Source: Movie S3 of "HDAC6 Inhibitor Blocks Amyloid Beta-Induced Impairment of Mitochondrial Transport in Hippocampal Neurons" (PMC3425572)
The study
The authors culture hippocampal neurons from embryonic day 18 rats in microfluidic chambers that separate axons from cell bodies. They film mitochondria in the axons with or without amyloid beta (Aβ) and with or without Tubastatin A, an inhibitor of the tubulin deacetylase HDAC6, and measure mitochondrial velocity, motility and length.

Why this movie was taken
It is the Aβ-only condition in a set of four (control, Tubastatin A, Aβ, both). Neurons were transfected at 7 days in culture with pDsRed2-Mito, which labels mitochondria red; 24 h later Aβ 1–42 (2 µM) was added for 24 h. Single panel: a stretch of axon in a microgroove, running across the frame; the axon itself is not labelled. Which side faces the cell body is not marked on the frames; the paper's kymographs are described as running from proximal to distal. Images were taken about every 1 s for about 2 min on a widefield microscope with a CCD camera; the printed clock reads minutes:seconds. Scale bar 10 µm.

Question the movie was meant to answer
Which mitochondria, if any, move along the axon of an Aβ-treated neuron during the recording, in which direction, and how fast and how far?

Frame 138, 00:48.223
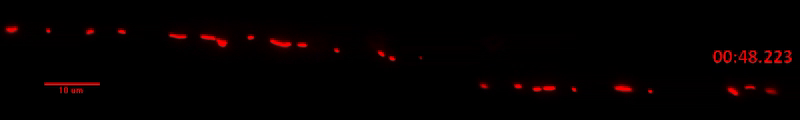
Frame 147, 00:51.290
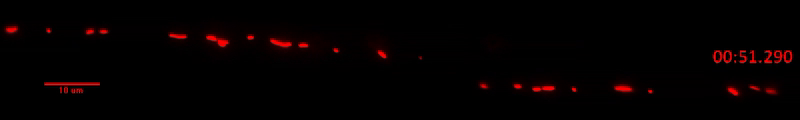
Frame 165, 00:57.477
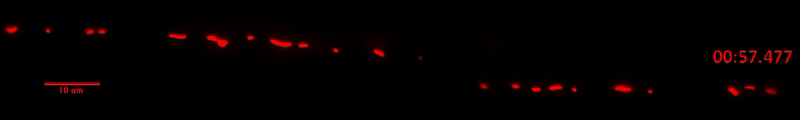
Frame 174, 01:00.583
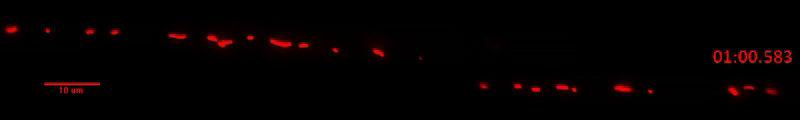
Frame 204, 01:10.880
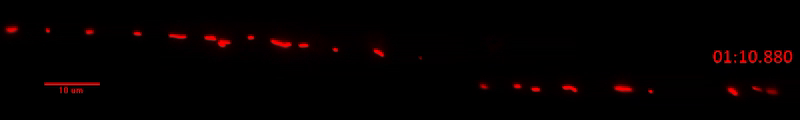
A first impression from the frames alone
Movers often halt about 1-1.5 µm short of, or just beyond, a stationary mitochondrion, without touching it. Frames: the mid-axon dot stops about 2 µm centre to centre before one stationary mitochondrion (46-49 s). It stops about 2.3 µm before the next dot (81-93 s) with a visible gap, and about 2.3 µm beyond that same dot (99-104 s). The first traveller repeatedly halts at a similar stand-off distance. Runs of about 1 µm/s occupy the stretches between. Halts across a clear gap cannot be explained by overlap or fusion with the labelled organelle. Inference: each stationary mitochondrion may sit within a wider unlabelled domain that slows cargo, such as a varicosity, vesicle cluster, ER, actin patch or local calcium or ATP/ADP gradient, or the microtubules may end there. Stationary mitochondria are close together here, so some coincidence is expected.

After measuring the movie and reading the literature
Mitochondria pause between, beside and on parked ones
One moving mitochondrion in a single amyloid-treated axon made 3 of its 10 pauses across a clear dark gap about 2.4 µm from a parked one and 4 of 10 while touching or overlapping one, and no preferred stand-off distance survives a test that allows for having searched many distances.

What cannot be tested comes first: nothing but mitochondria is labelled, there is one axon per condition, and so no cause of a halt can be shown.

The question is whether moving mitochondria stop at a set distance from parked ones without touching. The mid-axon mitochondrion travels 26 µm leftward in bursts of about 1 µm/s. Of its 10 pauses, 3 have a clear dark gap of about 1.1 µm: before and beyond one small parked mitochondrion (80-94 s and 100-106 s), and at the start of the film beside a faint one, a case the first account missed and whose arrival is not seen. Three have smaller gaps and 4 have none. The longest, 58-75 s, is spent overlapping a parked mitochondrion. The 46-49 s example is a three-second slowing that closes into contact. The first traveller does not share the distance: its 5 pauses lie 2.8 to 7.4 µm from the nearest parked centre.

Is 2.4 µm special? Three of 10 pauses fall at 2.25-2.5 µm where 0.7 are expected, but allowing for having searched all distances gives p=0.32; all 35 pauses from three axons give p=0.24 by centre and 0.35 by edge. Against this reading, several uncorrected centre-based counts are above chance: pooled 17 against 10.5, p=0.008, and the two other axons alone 10 against 5.8, p=0.026; this film's longer pauses are enriched too (6 of 7 against 2.5). Edge-based counts, closer to 'without touching', mostly stay near chance, apart from the long pauses here (p=0.025 to 0.079). The tests would usually catch an effect in half the pauses but miss one in a quarter, so a weak preference remains possible.

Mitochondria are slow more often near parked ones in the Aβ and control axons, less often in the Aβ+Tubastatin axon. Gapped, contact and remote halts also occur in the control, so nothing points to amyloid.

The source paper measures speed, percent motile, length and density; the passages and Figs 2-4 that I examined do not address where pauses fall. The nearest paper I opened, a crowding review, already says mitochondria slow or stall other organelles nearby; pausing at microtubule ends is another known cause. The most direct study, Che et al. 2016, could not be opened.

Seen: 3 clear-gap halts of 10 in one mitochondrion, and 4 without a gap. Inferred: ordinary stop-and-go transport among closely spaced organelles, perhaps with mild crowding. Untested: any unlabelled stopping zone. Interest is low.

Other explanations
1) General slowing near stationary organelles (crowding, or shared actin-rich or synaptic sites). For: higher slow fraction near mitochondria in 2 of 3 tracked axons and uncorrected centre-based excess; the kind of effect is known. Against: reversed in the third axon; contact-range pause counts only slightly above chance (edge <1 µm: 16 sites vs 12.7, p=0.15; control alone 10 of 22 pauses vs 5.9, p=0.04 uncorrected). About 25%.
2) Halts at microtubule ends that happen to lie near mitochondria. For: known for synaptic vesicle precursors in C. elegans. No microtubule label and too few cargoes per site to apply that paper's repeat-pause criterion, so untested. It could underlie the best explanation.
3) A dedicated unlabelled stopping zone around each parked mitochondrion. For: 3 clear-gap pauses at about 2.4 µm, on both sides of one dot. Against: 4 of 10 pauses without a gap, 0 of 5 pauses of the first traveller at that distance, scan-corrected p=0.24-0.66. About 4%.
4) Artefact (drift, repeated frames, saturation): repeats only set sampling to about 1 s; saturation cannot make a 6-px dark gap. Under 3% for the clear-gap halts.
5) Aβ-specific effect: gapped halts also occur in the control (x=290, 1.9 µm from edge; x=242, 2.45 µm), so unsupported; one axon per condition cannot test it.

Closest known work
Nearest opened: PMC6823667 (crowding review). It states that mitochondria slow or stall transport of other organelles nearby and that stationary cargo and actin-rich regions locally impede moving cargo (citing Che 2016, Sood 2018). Same: slowing of moving cargo near parked organelles. Left as new: only a fixed non-contact stand-off between mitochondria, which my tests do not establish.
PMC7873188 (opened): synaptic vesicle precursors pause at microtubule ends in C. elegans; names organelle barriers and tug-of-war as other causes. Different cargo and organism.
PMC3215736 (opened): mitochondrial pausing in cultured neurons depends on GSK3β and tau; no pause positions in the passages read.
PMC4695265 (Che, Chowdary, Cui 2016, 'Cargos slow down when crossing stationary organelles'): could not be opened; known only by title and citations in checks. Differs by title: crossing rather than stopping short.
PMC6333918 (abstract only): late endosomes often pause ON axonal mitochondria.
PMC4705540 (abstract only): spatial distribution of stationary and moving mitochondria in fly axons.

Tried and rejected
Three pause thresholds, three minimum durations, uniform and rotation nulls, centre and edge distances, merging of repeat stops: single p-values ran from about 0.004 to 1.0 depending on definition, so none was taken as a finding. A scan statistic over distance and width, a dwell-time shift test, a pooled power test and a guide-free re-track of the first traveller were then run; the earlier script had stopped before the shift and pooled power tests. The re-track agrees with the guided one closely in most frames but differs by up to 17 px in some. The other movies' tracks rest on hand-drawn guides. S2 was not tracked. An Aβ effect was rejected as unsupported.

